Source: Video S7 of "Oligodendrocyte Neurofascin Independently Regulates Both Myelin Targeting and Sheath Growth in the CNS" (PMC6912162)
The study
The authors use zebrafish and mice to ask what the cell adhesion molecule Neurofascin does in oligodendrocytes, the cells that make myelin in the central nervous system. In zebrafish they deplete Neurofascin B with a morpholino (nfascb MO) or a mutation and film single oligodendrocytes in the living spinal cord.

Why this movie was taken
It is an example from the comparison of myelin sheaths in control-injected and nfascb MO-injected larvae; this one is most likely nfascb MO-injected. The transgenes sox10:KalTA4 and UAS:mEGFP put membrane-tethered GFP (shown in grey) in oligodendrocytes and their sheaths. Axons are not labelled. Single panel, lateral view, anterior left, dorsal up; confocal z-stacks, shown as projections. Imaging of this series began at about 2.5 days post-fertilization, with stacks about every 10 min. The printed clock runs from 00:00 to 06:00, presumably hours:minutes. No scale is given.

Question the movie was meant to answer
How does the length of an individual myelin sheath behave over several hours?

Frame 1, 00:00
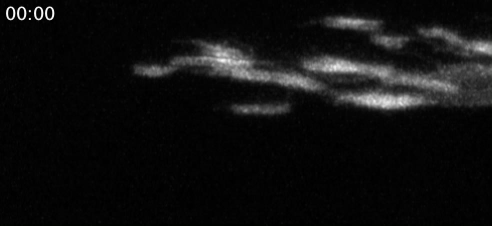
These are young myelin sheaths, most likely made by one or a few oligodendrocytes, early in myelination of the larval spinal cord. An oligodendrocyte sends processes to several axons, and each process that stays spreads around its axon as a sheath. From other work, a new sheath wraps and lengthens over hours as its edges advance both ways along the axon, while some sheaths shrink or are withdrawn. Neurofascin on the glial membrane binds the axonal contactin–Caspr complex at the sheath ends, the future paranodes, so it could anchor or guide those advancing edges. With Neurofascin B probably depleted here, the movie asks whether a sheath can still extend and hold its length.

Membrane-tethered GFP outlines several short, separate segments running roughly along the anterior–posterior axis, as expected for membrane following unlabelled axons. The bright ventral segment is thick in the middle and tapers at both ends, consistent with membrane concentrated centrally and thin leading edges. A shorter, isolated sheath lies anterior to it, while more dorsally several sheaths or processes overlap and cannot be separated. The broad, dim patch at the posterior edge is probably a cell body. Sheaths have therefore formed despite the likely depletion, but one time point cannot show whether they are growing, stable or retracting.

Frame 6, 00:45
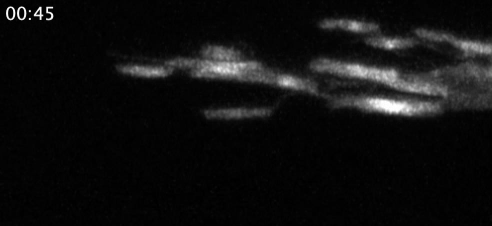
The isolated ventral sheath shifts along its axon more than it lengthens, and thin filaments probe ahead of it and its neighbours. Over 45 minutes its anterior edge moves forward by about half of the sheath's starting length while its posterior edge gives up about a third, so it ends only about 15% longer, close to the scatter between stacks. A faint filament reaches about half a sheath length ahead at 00:27, and by 00:36 the anterior edge has moved into part of that space, so the filament may have explored the axon first. At 00:36 and 00:45 another filament runs forward from the anterior group, past the tip of the most anterior sheath, which also extends less steadily.

Both ends are therefore mobile, with membrane presumably added at one and withdrawn from the other. Weak paranodal anchoring after Neurofascin B loss could contribute, but in unmanipulated larvae some young sheaths also stall or retract (PMC7523326). The more posterior sheaths stay nearly in place, so whole-larva drift is unlikely.

A thin process now runs from the ventral sheath's posterior end up to the overlapping membranes, probably its link to the oligodendrocyte. The bright posterior sheath keeps its thick centre; its brightness fluctuates, so membrane gain cannot be inferred.

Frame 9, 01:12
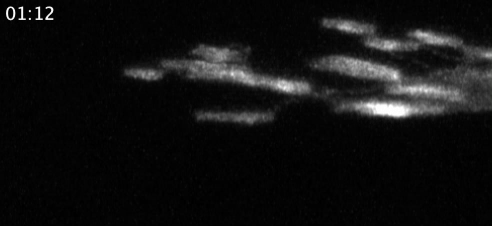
Individual sheaths are now behaving differently. The isolated ventral sheath turns its earlier shift into modest net growth, lengthening by roughly 15%. Most of the gain comes from its anterior edge, while its posterior edge holds or advances slightly instead of giving ground. It reaches this length by about 01:03 and then levels off. The thin process at its posterior end stays visible throughout and could supply membrane if it is the link to the cell.

The most anterior sheath does the opposite: its visible length falls by about 30%, mostly by 00:54, and its leading tip draws back, so the extension noted earlier was not kept. The filament that had reached past that tip is no longer seen from 00:54, so the exploratory process probably withdrew too, although it could have left the imaged depth. Opposite changes in nearby sheaths argue against simple drift and suggest local control, perhaps by each axon or each edge's adhesion. Depleted Neurofascin B could make gains harder to hold, but young control sheaths may also fluctuate.

Near the cell body, what looked like one sheath resolves into two overlapping segments, more likely a clearer view than a split.

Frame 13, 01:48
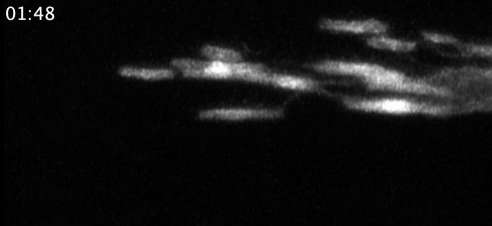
Sheath ends keep reversing direction, so these young sheaths appear to sample their axons rather than extend steadily. The isolated ventral sheath pulls its anterior edge back by about 01:21, losing over a tenth of its length. It then recovers to end roughly 10% longer, mainly through its posterior edge. The most anterior sheath dips at 01:30, then extends at its leading tip to about 45% above its 01:12 length, so its earlier loss was not commitment to withdrawal. Dorsally, one sheath gains about 20% while a neighbour gives up roughly a third, mostly at its anterior edge.

Membrane addition and withdrawal probably compete at each edge; weak adhesion after Neurofascin B loss could favour slippage, but early control sheaths may also do this. The thin process still joins the ventral sheath to membranes leading toward the cell body, strengthening the case for one shared oligodendrocyte. The two segments beside the cell body look continuous again, supporting overlap rather than a split.

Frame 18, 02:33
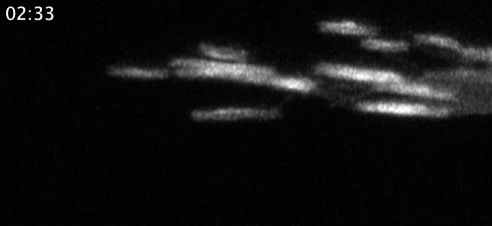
The sheaths keep exchanging small gains and losses at their ends, with little net elongation. The isolated ventral sheath holds its posterior edge nearly still while its anterior edge draws back, costing about 15% of its length by 02:15. It then readvances, finishing only about 5% longer. The most anterior sheath likewise shortens slightly before its leading tip pushes out in the last step, and a short dorsal sheath near the cell body lengthens after 02:15. Such reversals fit edges that advance without yet being secured; Neurofascin B loss could contribute, but no control is shown here.

The bright posterior sheath loses its thin anterior taper, while its thick, bright part reaches slightly farther toward the cell body. Its visible length is at most about 10% shorter, within its scatter, so membrane is probably spreading along the sheath more than leaving it, though focus could alter that profile. The thin process to the isolated ventral sheath persists, so the link survives these reversals. The paired segments beside the cell body separate visibly again, which still favours overlapping sheaths over a split.

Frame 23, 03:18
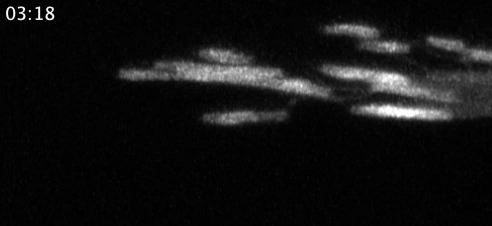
One sheath in the crowded group now makes a gain that it keeps, while the bright posterior sheath fills out. In the group, the upper sheath's anterior edge advances mainly between 02:51 and 03:00, by about a fifth of the isolated ventral sheath's length, and holds to 03:18. It now runs alongside the most anterior sheath, so the two probably follow separate axons, and its edge may have found enough adhesion to stay despite the likely Neurofascin B depletion. The thick, bright part of the posterior sheath lengthens by about a fifth, mostly toward the cell body, while its outer ends move little, as if membrane were spreading into its thinner end.

At 02:42 the group briefly opens into two strands, one tapering into a thin process toward the cell body. It closes by 02:51, so this is more likely axon or tissue movement than a sheath splitting, but it shows separate sheaths and a likely shared oligodendrocyte.

The isolated ventral sheath lengthens slightly to 02:51, then loses about 15% by 03:09 as its anterior edge draws back. A posterior advance by 03:18 restores its starting length, slightly farther posterior on the axon. Its thin process is barely detectable at 02:42 and clear again at 02:51, so it was not disconnected. The most anterior sheath's tip draws back slightly.

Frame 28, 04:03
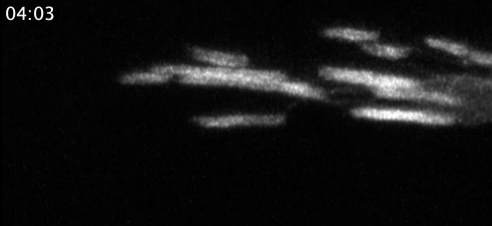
These sheaths still oscillate around nearly constant lengths, so membrane gain and loss at their edges are close to balanced. The isolated ventral sheath advances its anterior edge by 03:27, lengthening about 10%. It loses this by 03:36, then slowly regains part of it, while its posterior edge barely moves. The most anterior sheath pushes its tip out by 03:36 and has withdrawn it by 03:54. The bright posterior sheath ends close to its length at 03:18, now with an even profile. Extension machinery therefore still works, but some new ground is not held. That fits poor anchoring after the likely Neurofascin B loss, although immature control sheaths could also fluctuate.

A thin process briefly visible at 03:27 arches from the cell body toward the dorsal sheaths, and the ventral link persists faintly, favouring one shared oligodendrocyte.

In the anterior group, the upper sheath keeps the ground it took at 03:00. Its front edge still forms a step above the most anterior sheath at 04:03, while a small gap remains below it between that sheath and the one behind. Separate sheaths on neighbouring axons therefore remain the better reading, and one edge here does hold its gain.

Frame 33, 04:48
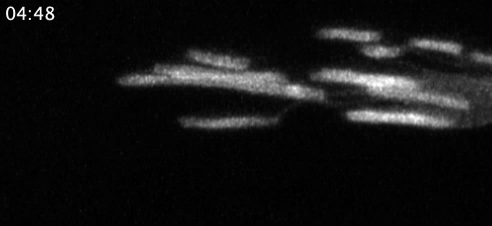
Several sheaths now gain ground at their anterior edges, though one neighbour loses length, so control still looks local. The isolated ventral sheath stays almost level until 04:30, then its anterior edge advances over two steps by about a tenth of its length; its posterior edge slips slightly, leaving a net gain of roughly 8%. The posterior dorsal sheath lengthens by about 20%, mostly anteriorly in small steps, and pulls clear of the sheath behind it. A short dorsal sheath loses almost a fifth, chiefly from its posterior edge. The most anterior tip barely moves, which argues against whole-larva drift.

The overlapping pair beside the cell body extends outward at both ends, posteriorly first. The bright sheath's posterior edge advances by 04:30 but retreats by 04:48. Weak anchoring after the likely Neurofascin B loss could explain such reversals, without excluding normal immaturity.

In the anterior group, the upper sheath's front runs forward until 04:21, then falls back to about where it began by 04:48. Beneath it, the small gap between the most anterior sheath and the sheath behind closes between 04:21 and 04:39 and stays closed. Their facing ends have probably met on one axon or slid past each other on adjacent axons; unlabelled axons leave both possible.

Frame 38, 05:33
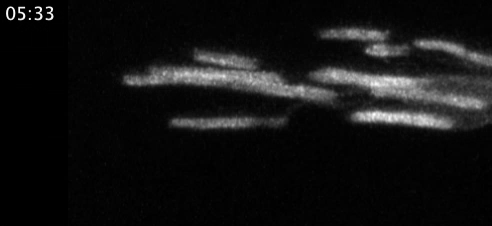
The isolated ventral sheath now makes its clearest gain so far, lengthening by about 20%. It grows only slightly until 05:15, then its anterior edge advances in two steps, and its posterior edge adds ground at 05:33. Neighbouring sheaths shift slightly in the opposite direction, so drift does not explain the anterior gain. Membrane delivery probably outpaced withdrawal at these edges, perhaps through the thin process still joining the sheath. Likely Neurofascin B depletion therefore does not block extension, but the last gain is too recent to count as held.

The two most posterior dorsal sheaths close the gap that opened earlier, mainly as the rear sheath's anterior edge advances by 05:06, and stay in contact. They may be meeting on one axon, though they could be passing on adjacent axons. The lower member of the pair beside the cell body also extends posteriorly, while the short dorsal sheath shortens around 05:15 and recovers. The bright ventral sheath changes little, so edge control still appears local.

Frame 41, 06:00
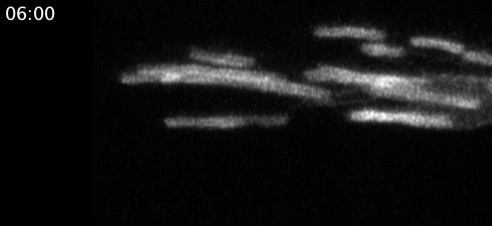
The isolated ventral sheath keeps the ground it gained by 05:33, so its late growth was not just another brief excursion. Its length stays within a few percent: its anterior edge moves forward only about as far as neighbouring tissue does, while its posterior edge stays put. The thin process behind it dims by 06:00, but the sheath does not shrink.

In the anterior group, the upper strand advances its front edge along the lower strand in successive steps. It nearly closes their stagger while the most anterior tip barely moves, supporting two separate sheaths. A bright spot that appears there at 05:51 and persists lies close to where the gap between two sheaths closed earlier, so it could be overlapping sheath ends or locally concentrated membrane.

The two posterior dorsal sheaths show a boundary again at 06:00, so they had not fused. Other lengths are steady. Across six hours, sheaths stay mobile, yet the isolated sheath reaches about twice its starting length and several others are longer too, so probable Neurofascin B depletion does not abolish extension or short-term holding here. Whether it slows growth or weakens holding requires control sheaths.

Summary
An oligodendrocyte, probably one cell shared by most of these sheaths, sends processes to axons, and each process spreads into a sheath whose two edges can add or withdraw membrane. Through about 04:03 the edges repeatedly reversed: the isolated ventral sheath gave up posterior ground by 00:45, shortened near 01:21, 02:15 and 03:09, and recovered each time. The interval-by-interval reversals hide a steady sum. Compared directly, this sheath is about 45–50% longer than at the start by 03:18, about 70% longer by 04:48, and slightly more than doubled by 06:00, with its last gain, by 05:33, held. Nearby sheaths behaved differently. The bright posterior sheath filled out and ended perhaps 15–30% longer, two other dorsal sheaths gained roughly 30–40%, and the lower sheath beside the cell body extended posteriorly. None clearly disappeared. Control is therefore probably local, through each edge's adhesion, axon or membrane supply.

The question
Partly answered. An individual sheath's length is dynamic: it fluctuates by about 10% or more within tens of minutes, with or without slower net growth. The isolated ventral sheath shows this best because both ends stay visible; 00:00, 01:12, 03:18, 04:48 and 06:00 show its approximate doubling, far more than the bright sheath gained. Extension and at least short-term holding therefore survive the probable Neurofascin B depletion. In the preceding movie of the series, probably the control though this is unconfirmed, one well-isolated sheath also lengthens about 1.8–2-fold in six hours, with similar scatter between stacks (about 4–5% per step, against 6% here). Reversals like these are therefore not by themselves a sign of Neurofascin B loss. One sheath from each movie, without scale or confirmed knockdown, cannot show whether growth is slower than normal. Overlap also makes lengths in the anterior group and beside the cell body unreliable.

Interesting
1. The isolated sheath's net growth is almost entirely anterior, at the end away from its thin process; its posterior end retreats, then returns. At 00:27 a thin filament reaches ahead of the anterior edge, which moves into part of that space by 00:36. The process's attachment or an axonal barrier may restrain the posterior end, while filaments may scout ahead of the free one. Confidence is high for asymmetry, since neighbouring sheaths do not shift with it, but low for cause, and the filament is seen before only one advance. Test: label axons and nodal proteins, image faster, and map process position and filaments against edge growth in many sheaths.

2. The bright posterior sheath changes from a thick-centred, tapered form to a more even profile by 03:18. Its bright part lengthens by about half over the movie, mainly posteriorly, while its full visible length grows much less. Stored membrane may spread into thinner parts before the sheath lengthens. Confidence is moderate for the shape change, low for cause because focus and the overlapping cell body can contribute. Test: volumetric imaging followed by electron microscopy.

3. The two posterior dorsal sheaths close and reopen a narrow gap, still distinct at 06:00, whereas a gap in the anterior group closes by 04:39 and stays closed. Sheath ends may repel each other or abut on one axon, or pass on neighbouring axons. Confidence is low. Test: label single axons, then ablate one sheath.

